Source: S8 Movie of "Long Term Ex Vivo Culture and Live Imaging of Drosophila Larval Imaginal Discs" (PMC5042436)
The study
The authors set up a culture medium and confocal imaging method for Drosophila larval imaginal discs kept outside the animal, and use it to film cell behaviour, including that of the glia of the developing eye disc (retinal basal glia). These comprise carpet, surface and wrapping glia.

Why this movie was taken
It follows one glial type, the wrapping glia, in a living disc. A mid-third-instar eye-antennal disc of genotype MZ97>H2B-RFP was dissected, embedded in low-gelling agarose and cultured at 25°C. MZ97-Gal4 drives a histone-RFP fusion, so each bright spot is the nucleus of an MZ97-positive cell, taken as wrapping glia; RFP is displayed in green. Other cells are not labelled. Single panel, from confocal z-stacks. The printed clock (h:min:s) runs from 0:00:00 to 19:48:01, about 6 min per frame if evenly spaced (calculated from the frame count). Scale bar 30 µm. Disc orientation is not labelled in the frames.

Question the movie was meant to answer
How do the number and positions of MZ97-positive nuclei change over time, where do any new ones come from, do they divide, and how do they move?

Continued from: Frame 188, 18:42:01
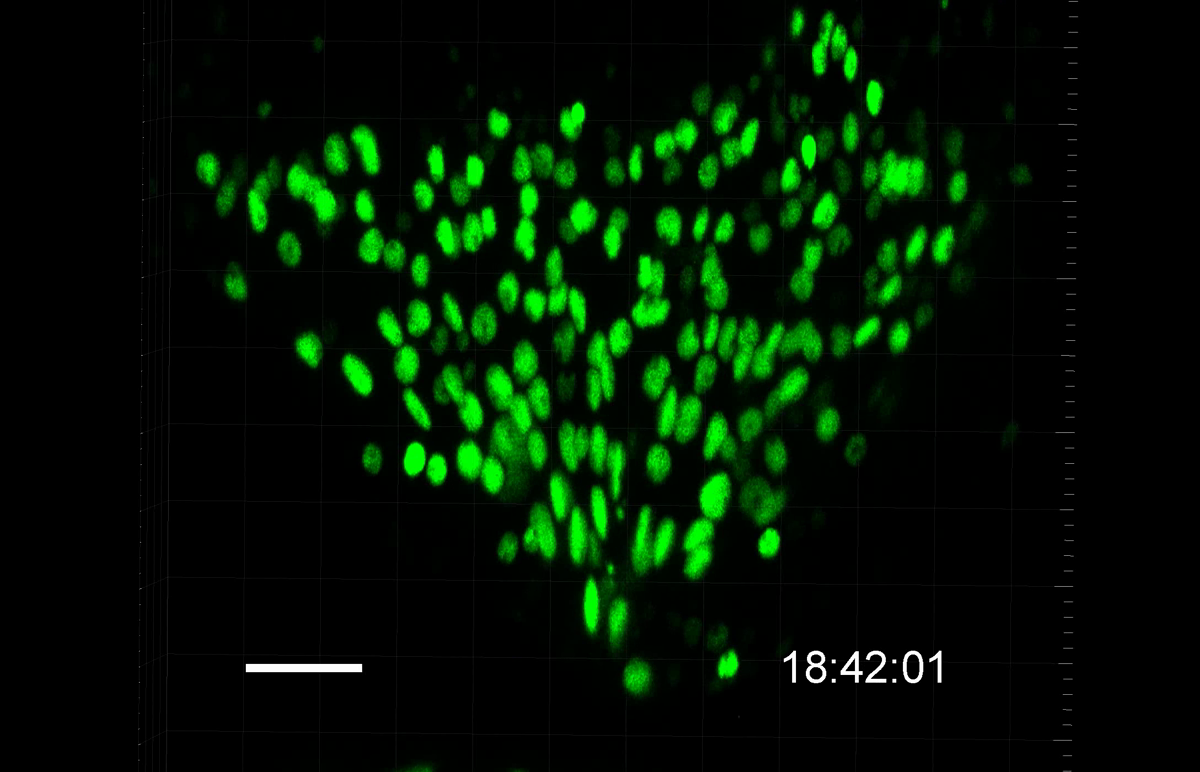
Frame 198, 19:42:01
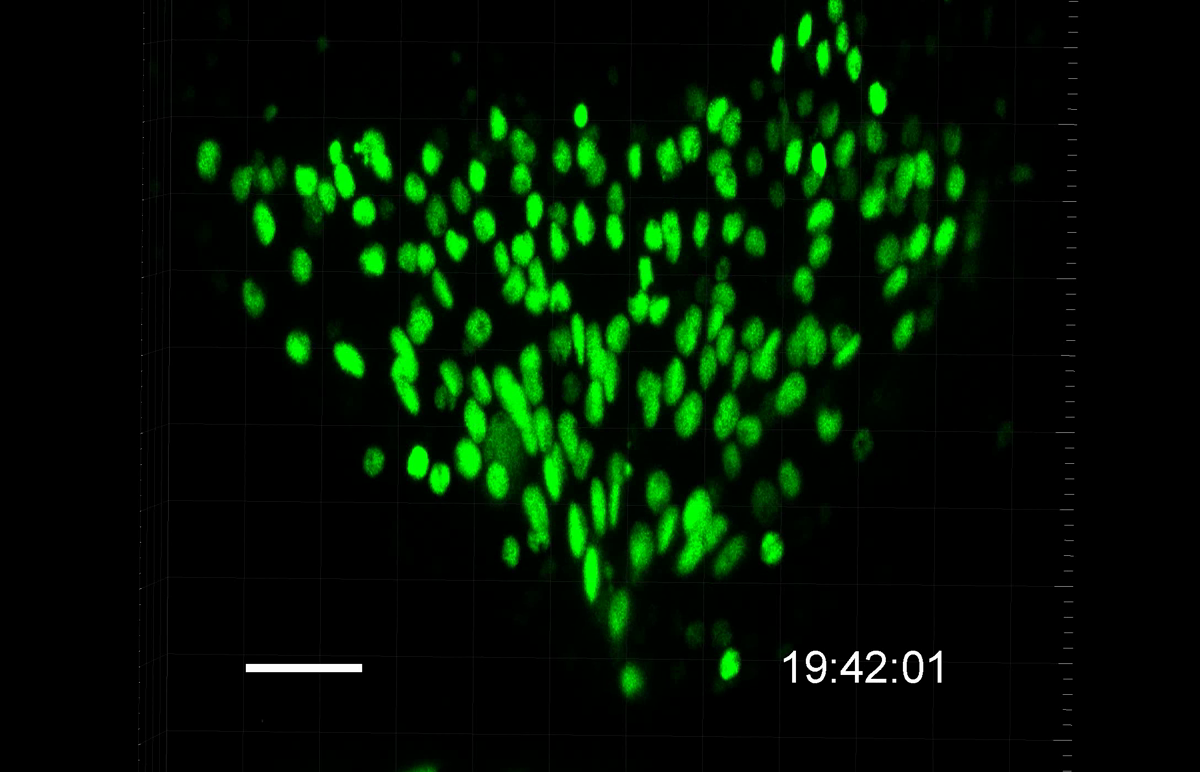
One glial nucleus near the sparser flank's front probably dies in this interval, while the rest keep shuttling. At 19:06 its outline becomes knobbly; it then brightens, sheds small specks by 19:12–19:24 and shrinks to roughly half its earlier area by 19:36. It forms no plate and no second nucleus, so condensation and fragmentation of a dying cell fit better than mitosis. The specks come to rest against a neighbouring lobed body, which looks like two overlapping nuclei.

In the neck, the rearmost elongated nucleus creeps about 8 µm forward, mostly between 19:00 and 19:30, while its neighbour barely moves. This steady retreat from the presumed stalk again suggests reversible transport within individual processes, though cell migration could look similar. Nuclei crossing the large diffuse nucleus slide aside, leaving it in place as a separate, probably carpet glial cell.

The compact nucleus at the midline front is single again by 18:54, confirming that its doublet was an encounter. A midline speck drifts about 12 µm forward, perhaps debris carried inside a glial cell. At least 175 nuclei can be separated, with little net addition since 18:42, and the file ahead of the fuller flank stays bright.

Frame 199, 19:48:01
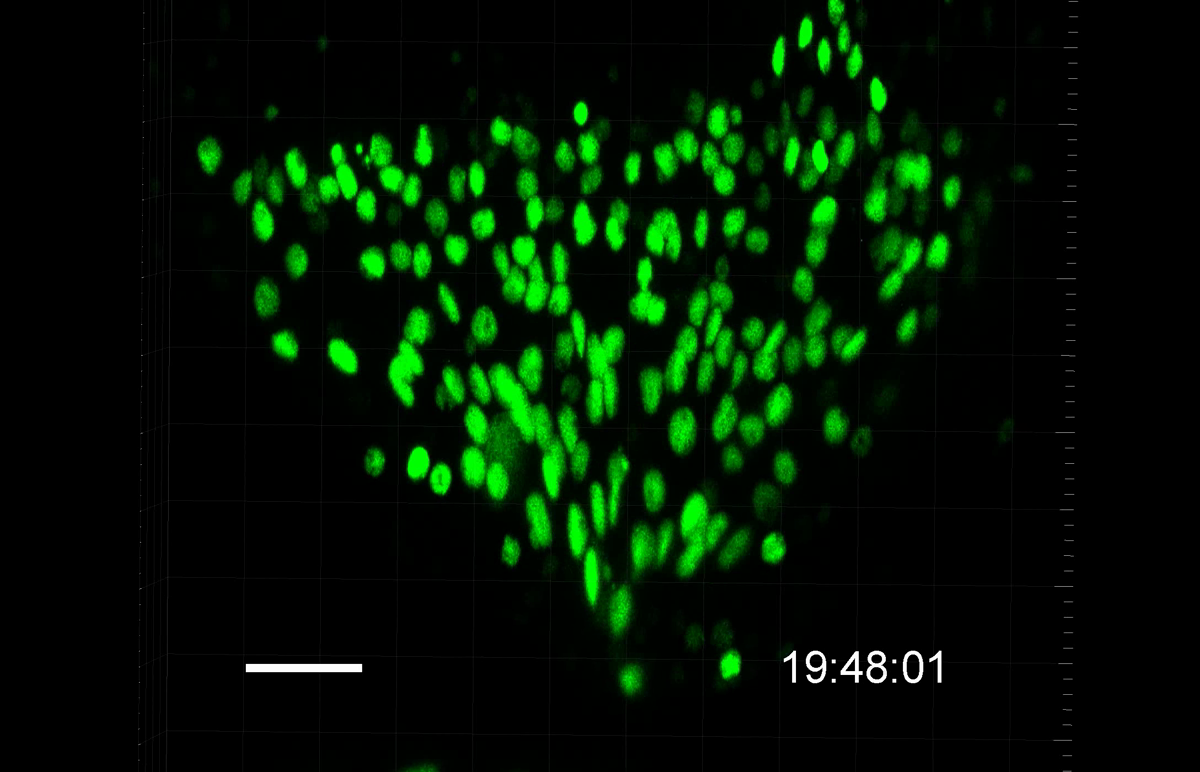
Wrapping glia continue short-range nuclear shuttling through this last 6-minute step, with no clear addition to the roughly 175–180 MZ97-positive nuclei that can be separated. On the sparser flank, one nucleus shifts about 4 µm outward while a near neighbour moves a similar distance inward, and on the fuller flank another slips about 4 µm inward and rearward. The neck, the bright pair and the large diffuse, probably carpet glial, nucleus hardly move, so traffic is still selective, as expected for transport within individual processes.

The lobed body near the sparser flank's front resolves into two ordinary-sized nuclei, so it was an overlap. The specks lie free beside it, and the shrunken, bright nucleus they probably came from stays compact, consistent with a dying cell and its fragments. Near the midline, two separate nuclei conversely press into one arched body, another encounter rather than division. The compact nucleus at the midline front is still single, and this step shows no mitosis.

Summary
Wrapping glia ensheathe photoreceptor axons; in other work they differentiate from surface glia that receive photoreceptor FGF, and do not divide themselves (PMC7595039). Here about 60 MZ97-positive nuclei at 0:00 already form a funnel, rounded at the front and elongated toward the presumed optic stalk. The population reaches roughly 90 by 5:00, 130 by 9:30 and at least 150 by 12:06, then rises more slowly to at least 175–180 by 19:48; overlap makes the late counts minimum values. Dim nuclei appear at the front and within the field, and some brighten in place. The front advances about 30 µm, mostly before 11:06, while the rear tip shifts only about 12–15 µm, so the glial field is not simply drifting. Nuclei shuttle both ways throughout, in bursts of 10–40 µm, while close neighbours stay still. The rear neck thins between 11:06 and 19:48. One nucleus near the sparser flank's front condenses, sheds specks and shrinks from 19:06, probably a dying cell.

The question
The movie answers most of it. The rise in number is clear, fast until about 12:00 and slower afterwards. Movement is also clear: nuclei move individually, intermittently and reversibly, best seen at 18:18–18:36, but a histone marker cannot separate nuclear transport from whole-cell migration. Origin is inferred. In-place brightening (9:30, 11:06, and ahead of the fuller flank at 13:06–17:12) and the absence of a stream from the neck favour unlabelled glia switching on MZ97, with depth changes and unlabelled migrants as alternatives. Other live imaging likewise found new wrapping glia appearing de novo at the front (PMC7595039). Division is rare: most doublets were encounters, but at 15:42–16:12 a dim nucleus probably divided. Its chromatin formed a plate-like bar, then two small nuclei, the measurable one with about half the bar's signal and later enlarging. One division cannot explain more than a hundred new nuclei. Another movie of this study, MZ97 with a cell-cycle reporter, is described as showing endoreplication without mitosis.

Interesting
First, compact bright nuclei file ahead of the fuller flank's front (from 13:06, six by 18:42), and several brighten nearly in place. They could be glia overshooting the furrow, or another MZ97-positive cell type, perhaps in the antennal disc. Their appearance is certain, their identity not. Repo, axon and furrow markers, plus comparison with uncultured discs, would test this.

Second, a large, dim nucleus emerges on the sparser flank at about 7:18, brightens for hours and stays near its place. It is probably a carpet glial nucleus with weak MZ97 activity; I am moderately confident. A smaller faint nucleus opposite is a much weaker candidate for the second. A carpet-glia driver and DNA content measurement would test it.

Third, the dividing cell (15:42–16:12) was only weakly MZ97-positive and had been dim for hours. It may have been a surface glial precursor, which can divide, rather than a mature wrapping glia. Imaging MZ97 together with a surface-glia marker would test whether weak MZ97 activity begins before the last division.

Fourth, neighbouring nuclei pass in opposite directions (14:48, 18:30–18:36). This could reflect opposing microtubule motors within long processes. Independent movement is well supported, the mechanism speculative. Sparse membrane labelling would distinguish nuclear from cell movement; glial dynein or kinesin knockdown would test the motors.

